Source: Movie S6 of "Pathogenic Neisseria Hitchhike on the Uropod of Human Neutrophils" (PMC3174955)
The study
The authors mix pathogenic Neisseria (N. gonorrhoeae and N. meningitidis) with neutrophils (PMNs) freshly isolated from human blood, and use live imaging and electron microscopy to study how the bacteria and the PMNs interact. A migrating PMN is polarized, with a pseudopod at the front and a uropod at the rear.

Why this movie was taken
It is one of the co-culture movies that add an epithelium. Piliated wild-type N. meningitidis FAM20 (100 bacteria per cell) were left to form microcolonies (clusters of bacteria) and adhere to human pharyngeal epithelial FaDu cells; PMNs were then added (after one hour per the caption, 90 min per the methods). The FaDu layer is called tightly confluent in the text, 60 to 80% confluent in the methods. Single panel, greyscale DIC, 63x objective, no fluorescent markers; nothing but the clock is labelled. One frame every 5 s; the printed clock runs from 00:00 to 08:35 (min:s). No scale bar is given.

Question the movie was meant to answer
What do PMNs, bacteria and epithelial cells do, and how do their positions relative to one another change over time, if at all?

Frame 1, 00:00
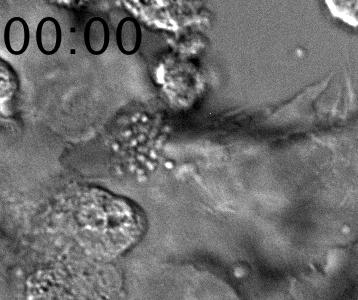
This co-culture sets three players against each other: a pharyngeal epithelium, meningococci attached to it, and neutrophils that hunt them. In other work, type IV pili bind the diplococci to host cells and to one another, and pilus retraction pulls them into microcolonies. PMNs sense bacterial products such as formyl peptides, polarize by driving actin into a pseudopod while myosin contracts the uropod, and crawl toward the source to engulf it. The experiment asks whether PMNs can reach and take up bacteria already anchored to an epithelium by their pili, and whether the epithelial cells move or stay put meanwhile.

At the start, one microcolony of a few dozen refractile cocci sits at the meeting point of broad, smooth, thin FaDu cells. Its members are still individually resolvable, so it looks loosely packed or spread in a shallow layer. The layer is open here: an epithelial edge with pointed protrusions borders what is probably bare substrate. Thicker, granular cells lie around the colony, probably PMNs; the one just below has a smooth, rounded margin, and another lies just above. Neither clearly encloses the colony. The thin, flat patch beside the bacteria could be a PMN lamella, an epithelial margin or a gap. A single frame cannot show who is migrating.

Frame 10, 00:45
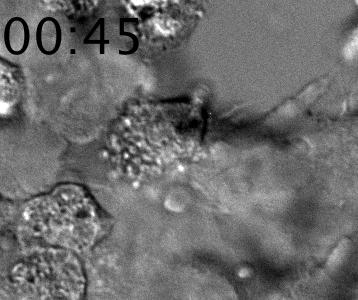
A PMN has crawled from the cell cluster above onto the microcolony within 45 s, while the FaDu cells largely hold their positions. It stretches toward the bacteria and reaches the colony's edge at about 00:15-00:20, still drawn out behind in a narrow tail. It briefly looks compact and rounded at 00:30, then flattens: its thick body shrinks against the epithelial margin as granular cytoplasm spreads into and beside the cocci, leaving a small rear knob, probably the uropod. This would fit actin-driven spreading at the front with myosin squeezing the rear forward, perhaps into the narrow space under the epithelial edge, though DIC cannot settle which cell lies on top.

The colony stays in place through this first contact, so its attachments withstand an arriving PMN, although the force on them is unknown. Its apparent enlargement is probably PMN granules mixed with cocci, not growth, and uptake is not demonstrated. The PMN below meanwhile withdraws from the colony, so not every neighbour is converging. The flat patch persists as the PMNs move, making a PMN lamella less likely there.

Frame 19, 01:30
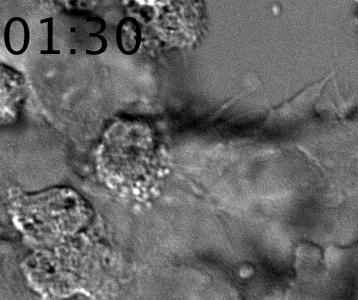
The PMN pulls its spread body together and then advances directly into the microcolony. By 00:55 it is already a compact cell with a sharp front pressed against the cocci, which shows that much of the colony's earlier enlargement was PMN cytoplasm. It holds this line until about 01:15, squeezing the cocci into a narrower band. Its small rear knob stays at the epithelial margin until about 01:20 while granular cytoplasm pushes among the cocci. By 01:30 the knob is gone and a rounded body sits where the colony's near half was, as expected if actin extends the front and myosin then retracts the uropod.

The cocci now form a crescent around the PMN's far side, displaced a few coccus widths away from it. The colony can therefore be shifted, probably by pushing, while staying cohesive, perhaps through pili. Fewer cocci are visible, but they could be engulfed, covered or compacted. The adjacent FaDu cells largely hold position, and the PMNs below change shape without joining in.

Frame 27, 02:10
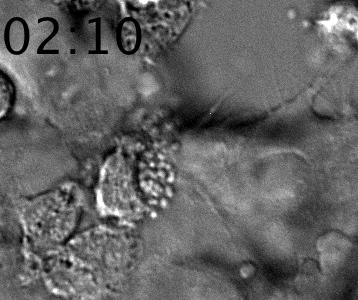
The PMN works its way around the microcolony while staying pressed against it, which suggests that adhesion or local bacterial cues keep it engaged. Between 01:30 and 01:50 its body shifts from above the cocci to beside them, then narrows by 02:10 into a thick half-moon whose concave side fits the colony. Granular material also appears between the colony and the epithelial margin, possibly a thin PMN extension starting to wrap the far end, or stray cocci.

Dozens of cocci are again resolvable in one tight cluster, so most of those missing at 01:30 were probably covered or compacted rather than engulfed. The group holds together as the PMN moves past, consistent with pilus-mediated cohesion; a cupped front could precede uptake, but none is shown.

The lower PMNs now come close: one spreads a broad lamella up to the first PMN's lower edge by about 02:00, and its neighbour lies just beside it, perhaps following bacterial or PMN-derived attractants. The FaDu cells largely stay put.

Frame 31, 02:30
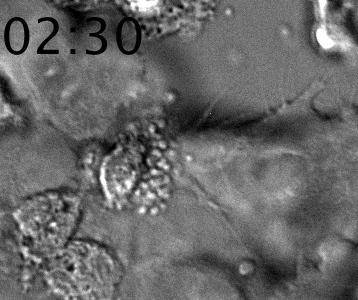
The PMN draws in its lower end while staying pressed against the microcolony. Its half-moon body shortens into a compact oval by 02:30, with dark granular cytoplasm at its upper end reaching among the cocci, perhaps as actin-driven extension there is balanced by contraction below.

The microcolony deforms instead of dispersing: its compact cluster becomes a longer band reaching to the epithelial margin, as the granular material there resolves into cocci. This favours bacteria over the PMN extension I suggested earlier. Such pliability would fit dynamic pilus contacts, although focus and uncovering may contribute. A few coccus-like bodies become distinct on the PMN's opposite side, perhaps bacteria carried around it or held in a thin extension. Uptake remains unproven, because bright bodies inside the PMN could be granules.

The lower PMN pulls back its lamella, opening a clear gap, so its approach was only transient probing. The FaDu cells hold their positions, leaving PMN movement as the likely source of this rearrangement.

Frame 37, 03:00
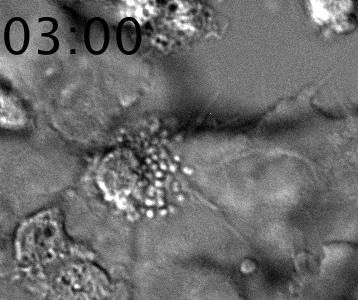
The PMN holds its place against the microcolony and reshapes itself instead of travelling. Its narrow oval body broadens into a rounder one by about 02:45, while cocci cap its upper end and reach around its lower end. The cocci also become more separately resolvable and form a looser fan. PMN cytoplasm may be pushing between them while flexible pilus links keep the group together, but the fan tightens and loosens between moments, so focus may contribute. No coccus can be followed into the PMN.

The coccus-like bodies on the PMN's far side give way to a pale, ragged fringe continuous with the cell. This favours a thin PMN extension or retracting rear membrane over the carried bacteria I suggested.

The lower PMNs draw farther away. The nearer one's bulging margin turns concave as it extends a process along its neighbour, so they remain motile but unrecruited. The adjoining FaDu cells largely stay put, so PMN activity still best explains the local rearrangement.

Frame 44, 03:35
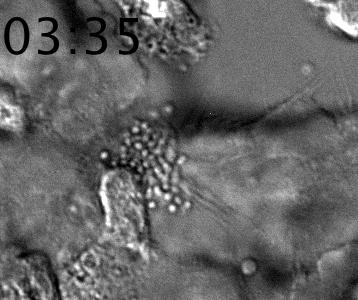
The PMN builds a new front beyond the microcolony while its other end stays on the bacteria, repolarizing its body along a new axis. Its rounded cell stretches into a column as the lower end pushes out from about 03:10, while the upper end draws back more slowly and stays in contact with the cocci. The ragged lower end is probably an actin-driven front and the smooth upper end a contracting rear, still held perhaps by adhesion to the bacteria. The colony thus caps what looks like the uropod. The pale fringe on its far side disappears as the cell lengthens, favouring retracting membrane.

As the PMN slides down the colony's flank, dozens of cocci reappear as one cluster around its upper end, so the colony has survived contact largely intact. Any uptake must be limited so far, though a few cocci could still be inside.

The lower PMNs part company: one withdraws, while the other spreads thin granular cytoplasm up to the first PMN's new front by about 03:25. Neighbour-derived signals could draw them together, but chance contact is possible. The adjoining FaDu cells largely hold position.

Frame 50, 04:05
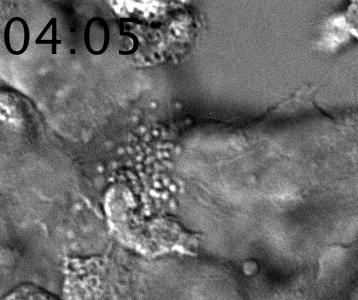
The PMN steers its new front around the microcolony toward another side. From about 03:45 its lower end bends toward the cocci, and by 04:05 it extends a ragged, spiky lamella beneath them while the smooth upper lobe stays against the colony's flank. The resulting hook fits actin pushing along a curved path, guided perhaps by adhesion or bacterial cues. It resembles an early phagocytic cup, with one or two cocci deep in its hollow, but neither closure nor internalized cocci can be seen yet.

Cocci move into the hollow of the hook as others trail toward the epithelial edge, stretching the colony into a looser but still connected group. The few cocci at its lower edge shift between moments, suggesting flexible tethering. The PMN may be tugging on attached bacteria, although focus contributes to the looser look.

The lower PMN withdraws again and leaves thin strands, possibly retraction fibres, so its contact was brief. The adjoining FaDu cells hold position.

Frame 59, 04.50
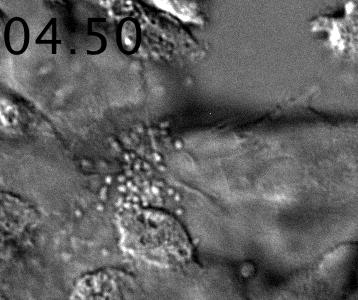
The PMN folds its hook shut and pulls its whole body to the microcolony's lower side, completing another step around the bacteria. Its smooth upper lobe slips out from beside the cocci between 04:10 and 04:20, leaving a thin tail that shortens as the stretched body gathers into a compact granular oval by about 04:40. This fits myosin-driven retraction of the rear into a front already established below, and supports the earlier reading of that lobe as the uropod.

The cup-like hollow disappears by 04:20, and two or three dark-rimmed bodies about a coccus wide lie inside the PMN where it was, behind a continuous margin. They could be phagosomes holding the few cocci at its base, trapped fluid or membrane folds, so a small uptake event is plausible but unproven. Dozens of cocci still sit outside along the PMN's convex upper margin, and the colony remains cohesive.

The adjoining FaDu cell develops a small bulge and thin ridge beside the colony, perhaps membrane deformation or a focus change; the pointed protrusions along its free edge have shrunk to stubs since the start. The lower PMN rounds up without rejoining, while a new PMN enters across the epithelium from about 04:35.

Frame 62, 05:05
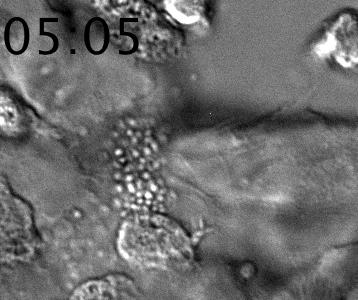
The PMN pauses below the microcolony, and the bacteria draw into line with it. Its body becomes a smoother, rounder oval and its upper margin settles slightly away from the epithelial edge, with cocci still touching it. The scattered flank cocci become fewer as the colony narrows into a column running from the PMN to that edge. A cohesive group anchored at one end and gently pulled by the PMN would behave this way, with retracting pili perhaps drawing the cocci together. Changing focus could also hide or reveal some, since individual bacteria cannot be followed between moments. No cocci are seen entering the PMN, but dark bodies like those left where the hook closed remain just beneath its bacteria-facing margin.

On the flank away from the cocci, the PMN grows a small nub into a forked, spiky tuft by 05:05. This is probably a set of thin actin protrusions, though retraction fibres are possible, and it does not yet lead the body anywhere.

The FaDu cells stay put; the small bulge beside the colony flattens, so it was a transient deformation or focus change. The newly arrived PMN spreads farther over the epithelium without reaching the bacteria, and the lower one stays back.

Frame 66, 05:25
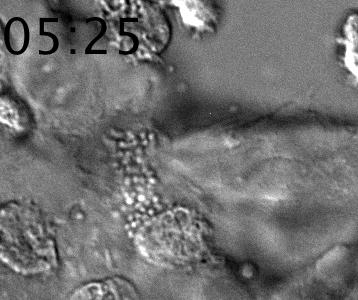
The PMN repolarizes toward its cocci-free flank and begins to pull the microcolony with it. By 05:10 the forked tuft has merged into a broad, ragged margin, and over the next 15 s the granular body shifts a fraction of its width in that direction while its opposite side stays smooth. This favours actin protrusions over the retraction fibres I considered, with the tuft becoming part of a new front.

The cocci still touch the PMN's trailing shoulder. As it moves, the colony's lower end tilts after it and the column narrows between 05:15 and 05:25, while the far end stays near the epithelial margin. Tension between PMN-bound and epithelium-bound bacteria, transmitted through pili, would produce this stretching, although a focus shift also dims the upper cocci. The dark bodies under the PMN's upper margin give way to rounded, vacuole-like outlines by 05:25; no coccus is seen entering.

The newcomer PMN crawls nearer across the epithelium and remains separate from the colony, while one over the open area moves away. The FaDu cells stay in place, although the pointed protrusions of their free edge have almost vanished.

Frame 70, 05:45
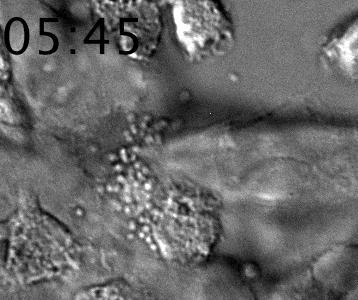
The PMN climbs back along the microcolony's flank instead of towing it away, so the pull I suggested at 05:25 was brief at most. Its ragged lower front smooths out by about 05:35, and granular cytoplasm then pushes up between the cocci and the neighbouring FaDu cell. Actin growth has probably shifted to this side, guided by contact with the bacteria.

The microcolony yields and wraps around the PMN. Its narrow column broadens away from the advancing cell, while cocci line the PMN's opposite side down to its lower end. A thinner waist joins this mass to the cocci at the epithelial margin, fitting pushing on a pliable, pilus-linked group, although focus alters which cocci are visible. A dark ring about two cocci across, with a paler centre, becomes distinct in the PMN from 05:35, probably a vacuole. It may descend from the dark bodies seen since the hook closed and could hold a coccus, but a nuclear lobe is possible and no entry is visible.

The newcomer PMN sends up a pointed process, then spreads toward the colony without reaching it. Other PMNs advance over the open area, while the FaDu cells stay put.

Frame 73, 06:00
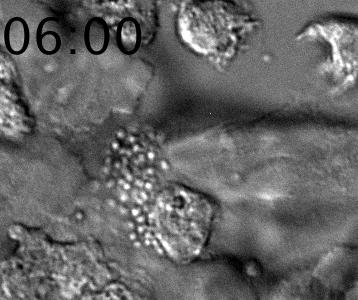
The PMN stalls against the microcolony's flank, and the bacteria relax into a continuous sheet beside it. Its ragged upper margin smooths within about 10 s, leaving a compact, angular body that fits snugly against the epithelial edge, so the climb I described at 05:45 was short-lived. Actin protrusion there has probably collapsed while cortical tension rounds the cell up, perhaps because the FaDu cell and the bacteria confine it.

As the push eases, cocci fill the thin waist by 05:55 and form one broad band from the epithelial margin to the PMN's lower end. Flexible pilus links could allow this redistribution, although sharper focus may exaggerate the spacing. Dozens remain outside, and none is seen entering. The round dark structure persists as a small, ring-like body, favouring a vacuole over a nuclear lobe; a phagosome is possible, but its contents are unknown.

The newcomer PMN withdraws its pointed process and spreads sideways beneath the colony, leaving a small knob. PMNs over the open area extend new spiky processes. The FaDu cells stay put, though the upper one's edge becomes more distinct, possibly through focus.

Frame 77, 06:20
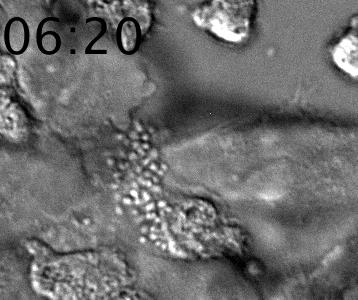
The PMN breaks its stall by building a new front on its cocci-free side and drawing the near end of the microcolony after it. Its compact body sprouts a ragged fringe there by 06:10, and the cell then flattens and stretches along the FaDu margin. Fresh actin extension probably drives this, while contact with the bacteria holds the rear: the cocci sit on the smooth end opposite the fringe, where a uropod would be.

The colony's lower half shifts with the PMN by a few coccus widths, but its upper end stays at the epithelial edge. That edge shows short points beside the cocci by 06:20, perhaps from tension through pili, though focus could reveal them. Towing, which I judged brief at 05:45, therefore seems to recur. Cocci now overlap the PMN's trailing shoulder so closely that bacteria and granules are hard to separate; uptake remains unproven.

The newcomer PMN gathers into a compact body, keeping its knob, probably a uropod. Both open-area PMNs lose their spikes, round up and move away. The FaDu cells do not migrate, although the upper one forms a small bleb-like bulge.

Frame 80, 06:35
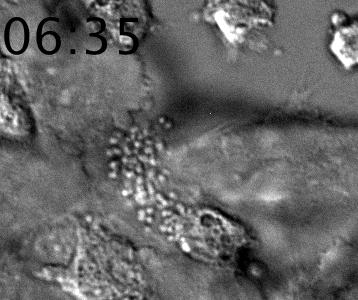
The PMN draws its rear into the front it built along the FaDu margin, and the microcolony stretches out behind it. Its ragged leading fringe advances little and smooths by 06:35, while the body shifts that way and narrows into a compact oval, as expected if myosin contraction now outweighs actin extension.

The cocci still cover its trailing end, and those along its lower flank gather into a tapering stream as the far end stays near the epithelial edge. By 06:35 the middle of the colony is thin, with cocci partly aligned in rows, which strengthens the towing reading: pili probably carry tension between PMN and epithelium. The colony stays connected.

The vacuole-like ring sharpens and smaller dark round bodies appear beside it. These could be vacuoles or phagosomes, but focus may reveal them and no coccus is seen entering.

The newcomer PMN spreads granular cytoplasm toward the colony without touching it and draws its knob into a tail, supporting a uropod. An open-area PMN extends a thin lamella. The FaDu cells do not migrate, but the flat patch between them beside the colony is narrower than at the start, its far border having drawn in by about three coccus widths; an advancing epithelial margin would do this. The upper cell's bleb fades.

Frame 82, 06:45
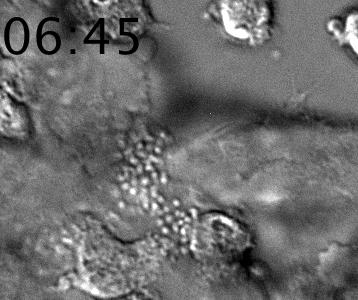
A second PMN, the newcomer, now reaches the microcolony. It pushes a granular lobe toward the trailing cocci, slowly until 06:40 and then quickly, and by 06:45 it meets them beside the first PMN. Its margin bends into a concave bay between two advancing regions, probably separate sites of actin extension. Bacterial products or signals from the first PMN could guide it, but chance is possible, since its spread at 05:45 stopped short, and overlap in depth could mimic contact.

The first PMN rounds up, and a clearer boundary separates its rear from the cocci, so much of their earlier overlap was not uptake. Its ring-like body persists without visible entry of bacteria.

The colony's epithelial end also slips a coccus width or two toward the PMNs, and its outlying cocci draw in or disappear. Some epithelial attachments may be yielding while pili hold the group together, although a focus change contributes. The FaDu cells stay put. The open-area PMN retracts its lamella, so that extension was transient.

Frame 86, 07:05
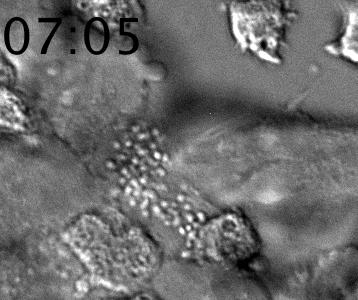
The second PMN's contact proves brief. Its granular lobe stays against the trailing cocci until about 06:55, narrows to a pointed bridge at 07:00, then pulls away to leave clear space by 07:05. As the concave bay fills in, the PMN becomes a compact oval, probably because its protrusion collapses and cortical contraction gathers the cytoplasm. It carries no recognizable cluster of cocci away, though a few could be hidden among its granules.

The first PMN edges farther along the FaDu margin, by a coccus width or two, with cocci still on its trailing side. The colony straightens into a diagonal band toward it but does not break, consistent with pilus-transmitted tension. Its far end remains at the epithelial edge and outlying cocci are visible again, so the slippage I inferred at 06:45 was probably largely focus or reversible stretch.

The ring-like body persists, with no visible uptake. The upper FaDu cell's bleb reappears while the epithelium stays put. An open-area PMN extends a pointed process, then broadens behind it.

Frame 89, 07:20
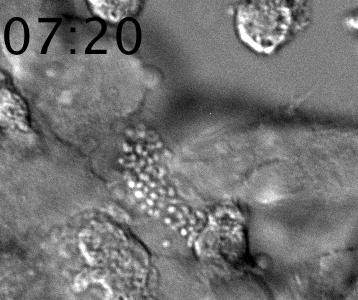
The first PMN pauses its slide along the FaDu margin and briefly bulges back toward the microcolony. It rounds up until 07:15, then granular cytoplasm bulges along that margin beside the nearest cocci, while the opposite, lower flank turns smooth and the body shifts back by about a coccus width. Actin extension has probably flickered on the bacteria-facing side, with cortical contraction smoothing the other flank.

As the pull eases, the colony recoils. It thins to a near-gap between its PMN-bound and epithelial parts at 07:15, then rejoins as a shorter, denser band by 07:20, fitting elastic or retracting pilus links, though focus adds to the change. Cocci along the PMN's lower flank disappear and one sits alone nearby; regrouping, detachment or uptake could explain this, but no entry is visible. The ring-like body also blurs, so its identity stays open.

The second PMN backs farther off, its margin toward the colony now smooth. A thin arc of granular material lies just outside that margin, either PMN membrane left behind or structure in the FaDu cell being uncovered. An open-area PMN retracts its pointed process and rounds up. The FaDu cells do not migrate.

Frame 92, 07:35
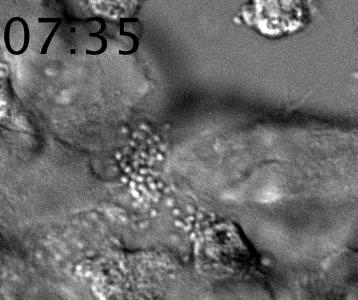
The first PMN resumes its slide along the FaDu margin, and the microcolony is pulled almost in two. The bulge of 07:20 sinks away by 07:25, and by 07:35 the upper end of the PMN has retreated a coccus width or two from the colony as the body becomes more angular. Actin support there has probably collapsed.

Cocci stay pressed to the PMN's trailing shoulder while the larger group remains at the epithelial edge, so the waist thins progressively until only one or two cocci bridge it. Both ends apparently hold better than the middle, as expected if pilus contacts between bacteria slip or break first, although focus may hide some links. Many cocci remain outside, with no visible uptake.

The second PMN withdraws from beside the colony and spreads granular cytoplasm sideways toward the first PMN's lower flank, perhaps following PMN-derived signals. The arc of granular, refractile bodies it uncovers does not follow it, so these are probably vesicles in the FaDu cell, material left on it, or stray cocci. An open-area PMN draws away, and the upper FaDu cell's bleb flattens while the cells themselves do not migrate.

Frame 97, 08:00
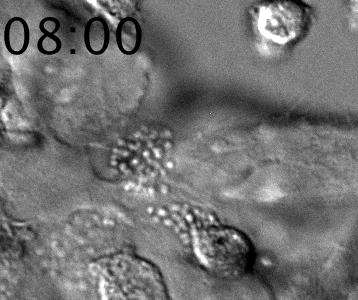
The microcolony separates into two visible groups, one at the epithelial edge and another on the first PMN. The waist first refills with cocci by 07:45, so the near-break at 07:35 was reversible. It thins again at 07:50 and opens by 07:55, with a gap of about two or three coccus widths at 08:00. The PMN travels little meanwhile, mostly rounding up. The middle probably fails as pilus links slip under tension between the two anchored ends, and the epithelial group shortens into a compact cluster, as recoil or pilus retraction would produce. Fine links below DIC resolution could persist, so this need not be a permanent break.

Perhaps twenty cocci fan out from the PMN's trailing side, outside a now sharp cell margin, so the PMN holds bacteria by surface attachment at its rear without visible uptake. The second PMN rounds into a smooth body and withdraws, ending its sideways approach, while another PMN begins to enter across the epithelium from behind it. The upper FaDu cell's bleb reappears briefly. The flat patch beside the colony has shrunk to a small bay bounded by a curved FaDu margin, so the epithelium slowly closes in without migrating.

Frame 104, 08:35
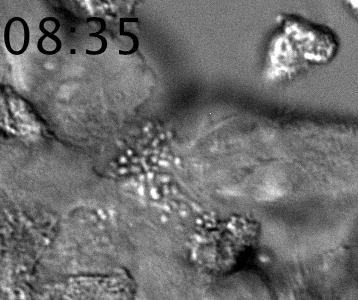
The microcolony reconnects across the gap that opened at 07:55. A few single cocci link the two groups at 08:10, the gap is still sparsely bridged at 08:20, then a column of cocci spans it by 08:25 and broadens by 08:35. The fan on the first PMN shrinks meanwhile, so some of its bacteria probably recoil toward the epithelial group through surviving or re-formed pilus links, although focus could reveal cocci at another depth. Two or three cocci lie free of the PMN's lower flank around 08:10-08:20, perhaps shed from it. The PMN slides no farther: its smooth margin turns ragged beside the FaDu border, with cocci and granules mingled over its upper shoulder. This could be renewed actin protrusion or early engulfment, but no entry is visible.

The second PMN flattens away. One PMN pushes a pointed front along the FaDu border toward the colony, and the PMN that entered behind the second spreads a ragged, granular body over the ground it left. An open-area PMN broadens a pointed process into a lobe. The movie ends with PMNs roaming and deforming a largely extracellular microcolony over an epithelium whose cells reshape their margins without migrating.

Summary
Meningococci form a microcolony at a junction between FaDu cells, and motile neutrophils repeatedly contact it. In other work, type IV pili bind these bacteria to hosts and to one another, while PMNs crawl by actin protrusion and myosin contraction. One PMN reaches the colony by 00:20, pushes among the cocci by 01:30, and works around it by 04:50, repolarizing several times. The colony yields: it becomes a crescent, a band, then a column by 05:25. At 04:05 the PMN hooks around a few cocci; the hollow closes by 04:20, leaving dark-rimmed bodies inside the cell. From 06:20 the PMN moves along the FaDu margin with cocci on its smooth trailing end, where a uropod would be, stretching the colony until a gap opens at 07:55-08:00. Cocci bridge the gap again by 08:25, and at 08:35 the main group lies near its starting place. A second PMN, which enters across the epithelium at about 04:35, touches the trailing cocci only briefly, around 06:45-07:00. Pilus links probably carry the tension and allow recoil. Dozens of cocci remain outside PMNs; uptake of a few is possible but unproven.

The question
The movie answers the question partly. PMNs change position continually: one travels from above the colony (00:00) to its flank (03:00), below it (05:25), then along the FaDu margin (06:45), while others approach and leave. Bacteria stay mostly together near the epithelial junction but are pushed, stretched and locally towed, then largely recoil (06:45, 07:55, 08:35). In a companion co-culture movie a PMN carries its colony away; here the main group stays. FaDu cells do not migrate but reshape: pointed protrusions on the free edge disappear by about 06:00, blebs come and go, and the flat patch beside the colony narrows by about four coccus widths. So mobile PMNs interact with an attached, deformable colony on an epithelium that stays in place. Uptake, exact cell layering, including whether the PMN works under the epithelial edge, and the role of pili remain unresolved in one DIC plane. One colony over 8.5 min cannot show how typical this is.

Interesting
1. The colony behaves like a viscoelastic body, stretching, thinning and rejoining (06:35-08:35). Dynamic pilus bonds could let it survive PMN forces; on endothelial cells, host protrusions also strengthen microcolony cohesion (PMC2642725). I am fairly confident of the deformation, less of its cause; focus affects the gap. Retraction-deficient pilT mutants, z-stacks, host-membrane markers and optical tweezers would test this.

2. The PMN contacts dozens of cocci for about eight minutes without bulk engulfment. Cohesion, anchorage, capsule or poor opsonization could hinder phagocytosis, although neutrophils in infected human venules grafted into mice do phagocytose adherent meningococci (PMC8316345). The dark bodies left where the hook closed, and a dark ring with a paler centre, about two cocci across, from 05:35, could be phagosomes or plain vacuoles. Inside/outside staining, pH-sensitive bacteria, and acapsular or opsonized strains would help.

3. The PMN repeatedly repolarizes while staying against the colony, and at 03:35 and from 06:20 the cocci sit on its smooth rear, away from the ragged front. Attachment at the uropod could retain a PMN, and keep bacteria away from its engulfing front, better than diffusible signals recruit others. This is tentative, from one colony. Uropod markers, actin reporters, non-piliated bacteria, and blocking formyl-peptide or LTB4 receptors would separate these ideas.

